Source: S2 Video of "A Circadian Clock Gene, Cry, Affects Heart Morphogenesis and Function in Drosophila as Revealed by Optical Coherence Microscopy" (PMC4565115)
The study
The authors use label-free optical coherence microscopy (OCM) to image the heart of living Drosophila repeatedly from larva to adult, measuring its structure and beating. They also test what RNAi silencing of the circadian clock gene dCry in heart and mesoderm does.

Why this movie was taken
It is the larva stage 3 (L3) example in a series of videos at successive stages. It is a transverse M-mode recording (2D + time) around abdominal segment A7. Genotype is not stated for the video; probably the control, 24B-GAL4/+. There is no fluorescent marker: grey level is backscattered light. Top: OCM cross-section through the heart tube. Bottom: a plot of heart chamber area (µm²) against time (s), drawn as the movie runs; the red asterisk appears to mark the current time point. The time axis covers about 6.2 s; M-mode images were acquired at 128 Hz, and the 399 movie frames are probably every second one. No scale bar.

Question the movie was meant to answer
How does the heart chamber's size and shape change over time at this stage, and how fast and how regularly does it beat?

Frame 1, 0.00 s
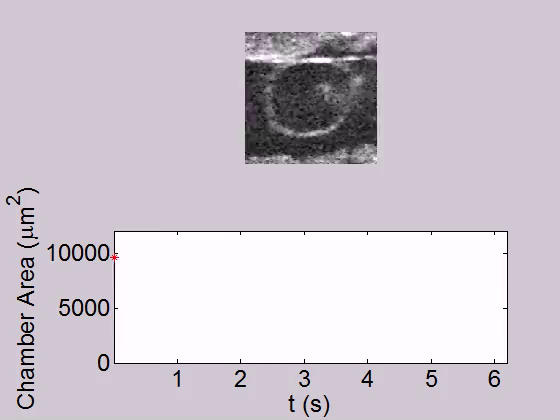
The larval heart is relaxed and full here, at or near diastole. Its lumen is wide and rounded in cross-section, and the plotted area is about 9,600 µm², equivalent to a circle roughly 110 µm across.

The heart is the posterior chamber of the dorsal vessel, a tube with a wall one cell thick, built from paired cardiomyocytes that meet along the dorsal and ventral midlines. Contrast comes from scattering: the muscular wall forms a thin bright ring, while hemolymph inside and around it scatters little. The tube lies just under the dorsal cuticle and epidermis, the bright layer it almost touches. The scattering tissue below is probably fat body or gut. A diffuse scattering patch lies within one side of the lumen. It could be an ostial flap, tissue next to the heart or an imaging ghost; one frame cannot decide. A valve is unlikely, because the larval heart has a single pair of valve cells, at the boundary with the aorta and well anterior to A7 (PMC13156796).

In other work on larvae, the beat is myogenic and usually starts posteriorly. Circumferential myofibrils squeeze hemolymph forward into the aorta; on relaxation, elastic recoil and suspending alary muscles are thought to reopen the chamber, which refills through the ostia. The recording follows one slice near A7, so it can report how far and how regularly the chamber narrows, but not the direction of flow. No beat has been seen yet.

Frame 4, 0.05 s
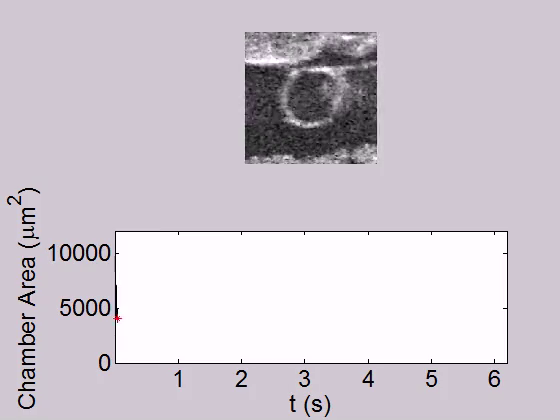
The heart is in systole: the cardiomyocytes are shortening around the tube and driving hemolymph out of this slice. The area inside the ring falls by about half in 0.05 s. It falls in nearly equal steps, so shortening is still at full speed here and end-systole has not been reached. The plotted area drops by a similar amount, from about 9,600 to 4,100 µm². Because the squeeze is already under way within 0.02 s, the first frame probably caught contraction just starting.

The ring looks thicker as it narrows, as expected when a wall of fixed volume shortens its circumference. The side walls move in most, roughly 15-20 µm each, and the lumen becomes rounder. The dorsal wall stays against the body wall at first, then leaves it and moves in about as far as the ventral wall, roughly 12 µm. Its attachment to the body wall is therefore loose. The scattering patch stays nearly where it was while the lateral wall closes in on it, so it is probably not fixed to that wall.

In other work, membrane depolarization and calcium entry, amplified by sarcoplasmic reticulum release, trigger this shortening; calcium is not measured here.

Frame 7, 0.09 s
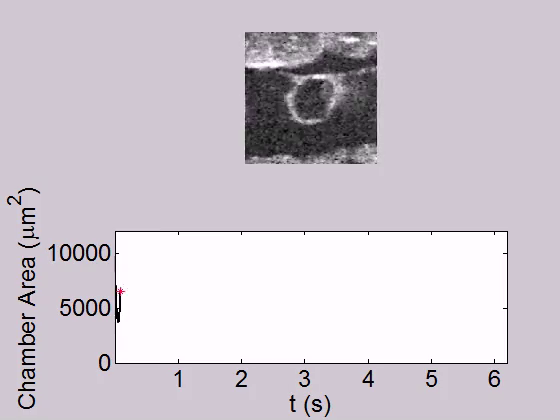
The heart reaches end-systole. The ring of cardiomyocytes keeps tightening until about 0.08 s and then barely changes, leaving an enclosed area about a third smaller than at 0.05 s and roughly 70% below the full chamber. The near-standstill suggests that shortening is ending, with no reopening visible yet.

The plotted area disagrees: it bottoms near 3,700 µm² at 0.06 s and climbs to about 6,500 µm² by 0.09 s, which would mean rapid relaxation. The ring itself stays small throughout, so that rise is probably an error in outlining the tight lumen and not a mechanical event.

The dorsal wall now pulls away from the body wall more than the ventral wall rises. Thin strands stay stretched from its dorsal corners, probably alary muscle or connective tissue, which could store elastic energy for reopening the chamber.

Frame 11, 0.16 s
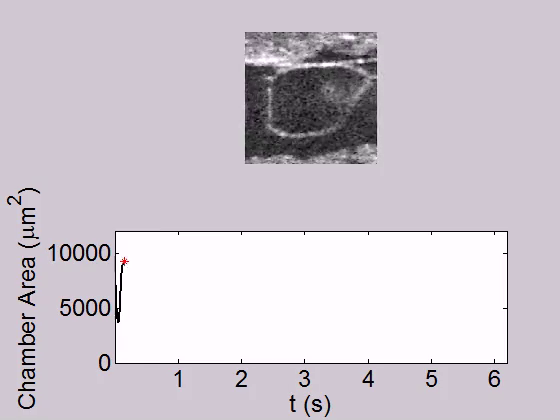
The heart has entered diastole: the cardiomyocytes release tension, and the chamber reopens from a small round ring to a wide, nearly full lumen in about 0.07 s. One dorsolateral corner gives way first. The whole ring then widens fastest around 0.11-0.14 s and slows by 0.16 s, while its wall thins as it lengthens.

The dorsal wall returns to the body wall, and the lumen becomes angular, with a straight lateral wall and a drawn-out corner. This suggests that suspending attachments, probably alary muscles and connective tissue, pull the slack wall open at a few points. Elastic recoil of the wall probably adds to this.

As the lateral wall moves outward, it leaves the scattering patch behind in the lumen. The patch has hardly moved through contraction and refilling, so it is probably not an ostial flap carried by the wall. It may be tissue blurred in from outside the slice, or an imaging ghost.

The plotted area had already risen to about 8,100 µm² at 0.11 s, when the ring was still small, so this part of the trace misreports the start of filling.

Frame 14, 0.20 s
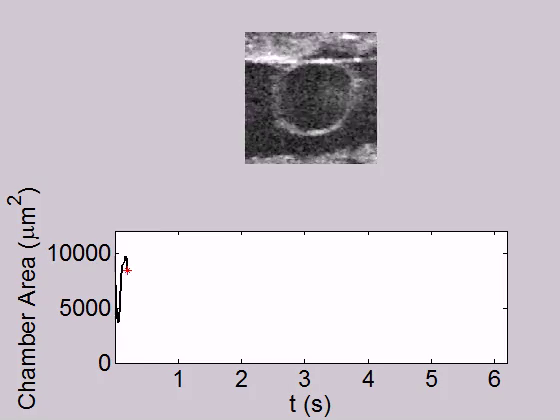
The heart finishes filling and almost at once begins a second systole. The chamber widens slightly to about 9,700 µm² at 0.17 s, hardly changes to 0.19 s, and then its side walls pull inward. The cardiomyocytes have probably been depolarized again. As they develop circumferential tension, they pull out the corners and flat side, so the slack, tethered lumen becomes nearly circular, as expected of a pressurized contractile tube. The dorsal wall stays against the body wall in this early phase. The scattering patch fades somewhat but does not follow the lateral wall inward.

Contraction onset near 0.00 s and again near 0.19 s gives a provisional rate of about 5 beats per second, with little rest between beats. One interval cannot show regularity.

Plotted area and visible section agree here: both have just started to fall.

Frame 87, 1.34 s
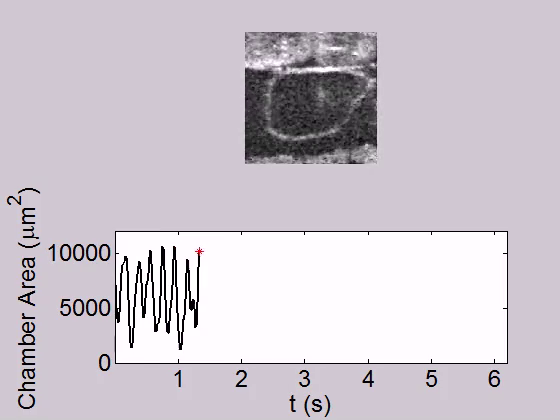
The heart has beaten steadily over this interval, and the current frame catches it refilled to about 10,200 µm². Filling peaks recur every 0.19-0.20 s, giving seven peaks in about 1.17 s, or roughly 5 beats per second. That regularity fits one dominant pacemaker driving coupled cardiomyocytes, although electrical activity is not measured here. The visible chamber refills to within about 6% of the same size on every beat.

The latest beat repeats the earlier sequence. The lumen rounds as tension develops, tightens to a small thick-walled ring by about 1.26 s, then is drawn open from its corners into the same angular shape. This recurrence supports fixed suspending attachments acting on slack muscle. The scattering patch is now a compact spot inside the lumen. It keeps almost the same position through each beat while the walls move around it, so it is not part of the contracting wall.

Plotted minima range from about 1,200 to 4,800 µm², but contractility is not varying: the visible ring tightens to nearly the same size every time, within a few per cent. Around 1.25 s the trace even rises while the ring keeps tightening, so the scatter comes from outlining the small lumen.

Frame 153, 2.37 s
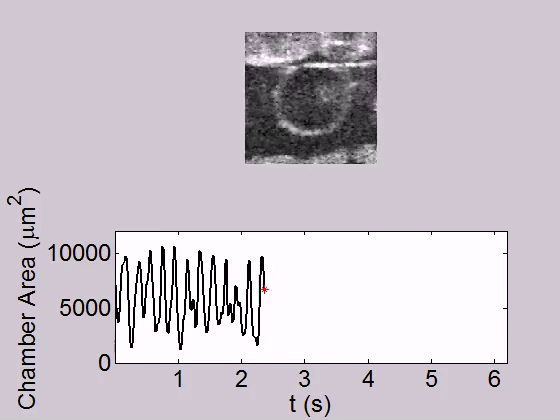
The heart keeps its rhythm and its beat shape, and the current frame catches another early systole: the slack, angular chamber has rounded up while still against the body wall. The visible chamber refills every 0.19-0.20 s, so the rate stays near 5 beats per second.

The plot suggests one odd cycle, a peak of only about 7,000 µm² near 1.90 s. The heart itself does nothing unusual there: the chamber tightens by about 1.86 s and reopens to its normal wide, angular shape by about 1.94 s, on time with the beats before and after. The small early peak is therefore an outlining error, and neither a premature beat nor poor filling.

In the latest full beat, trace and section agree in timing. Cardiomyocytes narrow the lumen quickly, then hold it small for about 0.05 s before it springs open from one corner in about 0.07 s. The plot falls from about 9,400 to 1,600 µm², roughly 80%, but the area enclosed by the midline of the visible wall falls by about 73%. The chamber empties deeply without closing.

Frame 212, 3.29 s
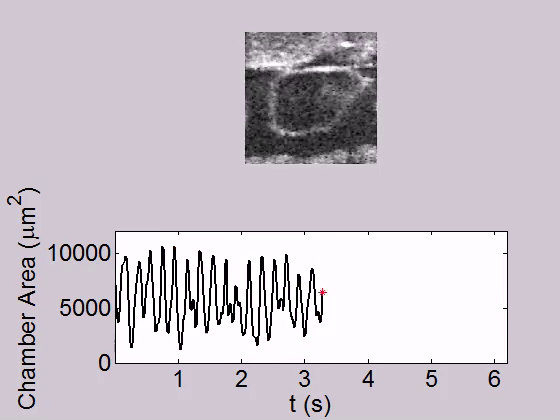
The heart holds its rhythm, and the current frame catches it partway through rapid refilling. The visible chamber fills at intervals of 0.20 s with almost no variation, so the rate stays near 5 beats per second and still fits a steady dominant pacemaker.

The latest beat is asymmetric in time. The cardiomyocytes take about 0.1 s to round up the full chamber and squeeze it to a small thick-walled ring. One dorsolateral corner is then drawn out into a teardrop while the ring is still near its smallest, and most of the lumen reopens within about 0.03 s, the opposite lateral wall following about 0.02 s behind. Release of muscle tension alone would let the wall slacken, so this abrupt opening from a corner fits pull from stretched alary muscle or connective tissue; inflow pressure could also help.

The last two plotted peaks are lower, about 8,000 and 8,600 µm², but filling is not weaker: the visible chamber reaches within about 4% of its usual full size in both beats.

The scattering patch has slid sideways by roughly 15 µm over several beats and now often lies outside the ring at end-systole. The wall passes across it with each beat, which again separates it from the heart wall.

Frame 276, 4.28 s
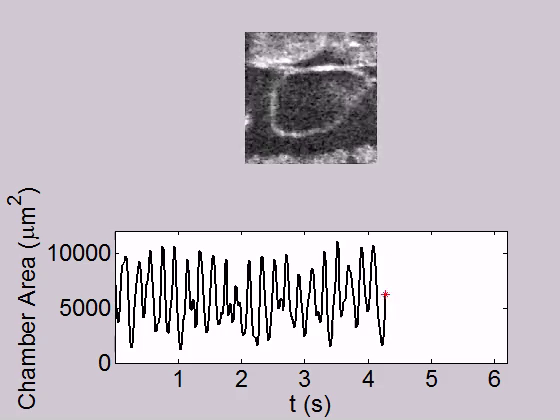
The heart keeps the same rhythm and contraction pattern, and the current frame again catches it in rapid refilling. Five more filling peaks follow at about 0.2 s intervals, so the pacemaker still holds about 5 beats per second. Plotted peaks return to 10,000-11,000 µm² after the lower pair near 3 s, apart from one near 8,900 µm²; the visible chamber fills to nearly the same size in all five.

In the latest beat, the cardiomyocytes achieve about two-thirds of the squeeze by 4.17 s, then tighten more slowly until 4.24 s. Plotted area falls from about 10,700 to 1,600 µm² (85%), but the area enclosed by the midline of the visible wall shrinks by about 71%, and an open lumen remains inside the thick ring. This beat is no deeper than its neighbours. Reopening is again faster, about 0.05 s to a wide lumen, starting at the same dorsolateral corner. Tethers probably pull there; an ostium could also admit hemolymph, but flow is not visible.

Equally large lumens at 4.08 and 4.28 s are plotted at about 10,300 and 6,300 µm², so tracing errors affect wide chambers too, probably where the patch blurs the wall.

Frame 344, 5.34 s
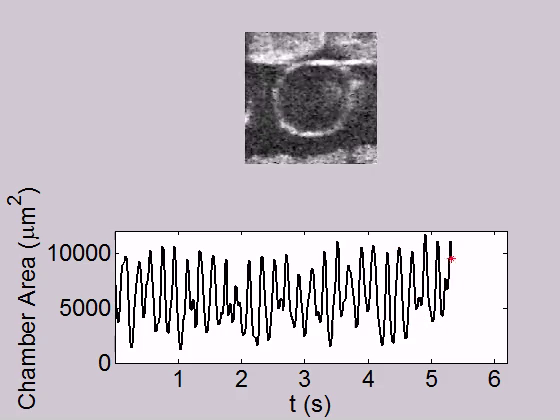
The heart keeps the same rhythm and beat shape, and the current frame catches another early systole. Six more filling peaks follow at about 0.2 s intervals, bringing the count to 27 in 5.3 s, a mean near 5 beats per second, which supports a stable pacemaker. The last three plotted peaks are high, at 11,000-12,000 µm², but the visible chamber is no larger than before, so filling has not strengthened.

As the cardiomyocytes tense, the lumen rounds up while its dorsal wall stays against the body wall, as expected when a slack tube becomes pressurized. In the preceding beat they squeezed the lumen until about 5.23 s. Already at its smallest, the ring is tilted toward the dorsolateral corner that opens first, consistent with tethers pulling before relaxation is complete. Reopening takes about 0.07 s.

The trace climbs to about 7,700 µm² while the ring is smallest, so this beat's shallow plotted trough does not mean weak contraction.

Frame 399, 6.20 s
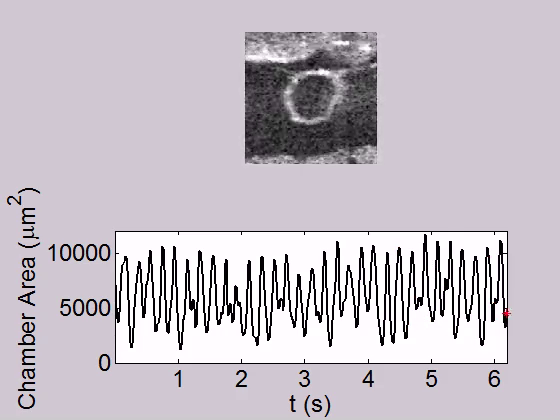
The heart keeps its rhythm to the end of the recording and is caught in late systole, with a thick-walled ring still tightening and its dorsal wall pulled clear of the body wall. Four more filling peaks bring the total to 31, at a mean interval of 0.198 s (about 5 beats per second) that varies by only about 3 ms from beat to beat. No beat is early, late or missing, so one dominant pacemaker probably drives the coupled cardiomyocytes throughout.

The last cycle repeats the pattern. The small ring tilts toward the same dorsolateral corner by 6.03 s and reopens to a wide, angular lumen by 6.11 s. It then rounds up and tightens with almost no rest, which fits cardiomyocyte tension alternating with tether-assisted recoil.

Recent plotted peaks of about 9,700-11,200 µm² match a visible chamber close to its usual full size. The trace rises from about 3,300 to 4,500 µm² while the final ring shrinks, so individual plotted minima remain unreliable measures of contraction strength; the ring itself reaches almost the same smallest size in every beat.

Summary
The larval heart works as a suspended muscular tube that fills and empties about five times per second. At 0.00 s the chamber is nearly full, about 9,600 µm², and contraction is just starting. The cardiomyocytes then shorten around the lumen and tighten it to a small, thick-walled ring by about 0.08 s. By 0.16 s they have relaxed, and the slack wall is drawn into an angular shape, probably by alary muscles or connective tissue together with elastic recoil. A new contraction rounds the chamber up from about 0.19 s, with almost no rest.

The same cycle recurs to 6.20 s, when the heart is again in late systole. The visible ring fills to within about 7% of the same size and tightens to within a few per cent of the same size on every beat, with no skipped or early beat. This regularity fits one dominant pacemaker driving coupled cells. In other work the beat is myogenic and moves hemolymph forward; this single slice shows neither electrical activity nor flow. The plotted area varies far more than the ring, so most of its beat-to-beat scatter is outlining error.

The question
The movie answers rate, regularity and shape clearly; absolute chamber size rests on the plot's own scale. The section shows 31 filling peaks, the first near 0.17 s and the last near 6.11 s: a mean interval of 0.198 s, varying by about 3 ms, or 5 beats per second (about 300 per minute). Tightening takes about 0.11 s and refilling about 0.085 s.

The full chamber is wide and angular (0.16, 1.34, 4.28 s); the contracting one is round and thick-walled (6.20 s). Full area is about 10,000 µm². Contraction reduces the area enclosed by the midline of the wall by about 70-75% in every beat, and a lumen always remains. The 80-85% falls in the plot overstate this, and its shallow troughs understate it.

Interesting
1. One dorsolateral corner repeatedly opens first (by 0.16 s and before 3.29, 4.28 and 6.20 s), and late-systolic rings already tilt toward it. The opposite wall follows about 0.02 s later. Stretched alary muscle may help filling: larval alary muscles are extremely deformable and joined to elastic matrix fibres (PMC10822924). The asymmetry is fairly certain, its cause is not; an oblique section or an open ostium could contribute. Cutting or silencing alary muscles on one side, with muscle labelled, would test it.

2. A scattering patch inside the lumen looks like a flap in single frames, but it stays almost still while the walls move past it. It drifts only slowly over many beats and often lies outside the ring at end-systole. It is therefore very unlikely to be part of the moving wall, and a valve is unlikely at A7. It may be neighbouring tissue blurred into the slice or an imaging ghost. Shifting the larva or the optical reference and re-imaging would separate these.

3. The plot shows an early, low peak near 1.90 s that resembles a premature beat, but the section shows a normal, on-time contraction and refilling. Plotted area alone could therefore report false arrhythmia or weak beats. Manual re-tracing of other recordings would show how often this happens.

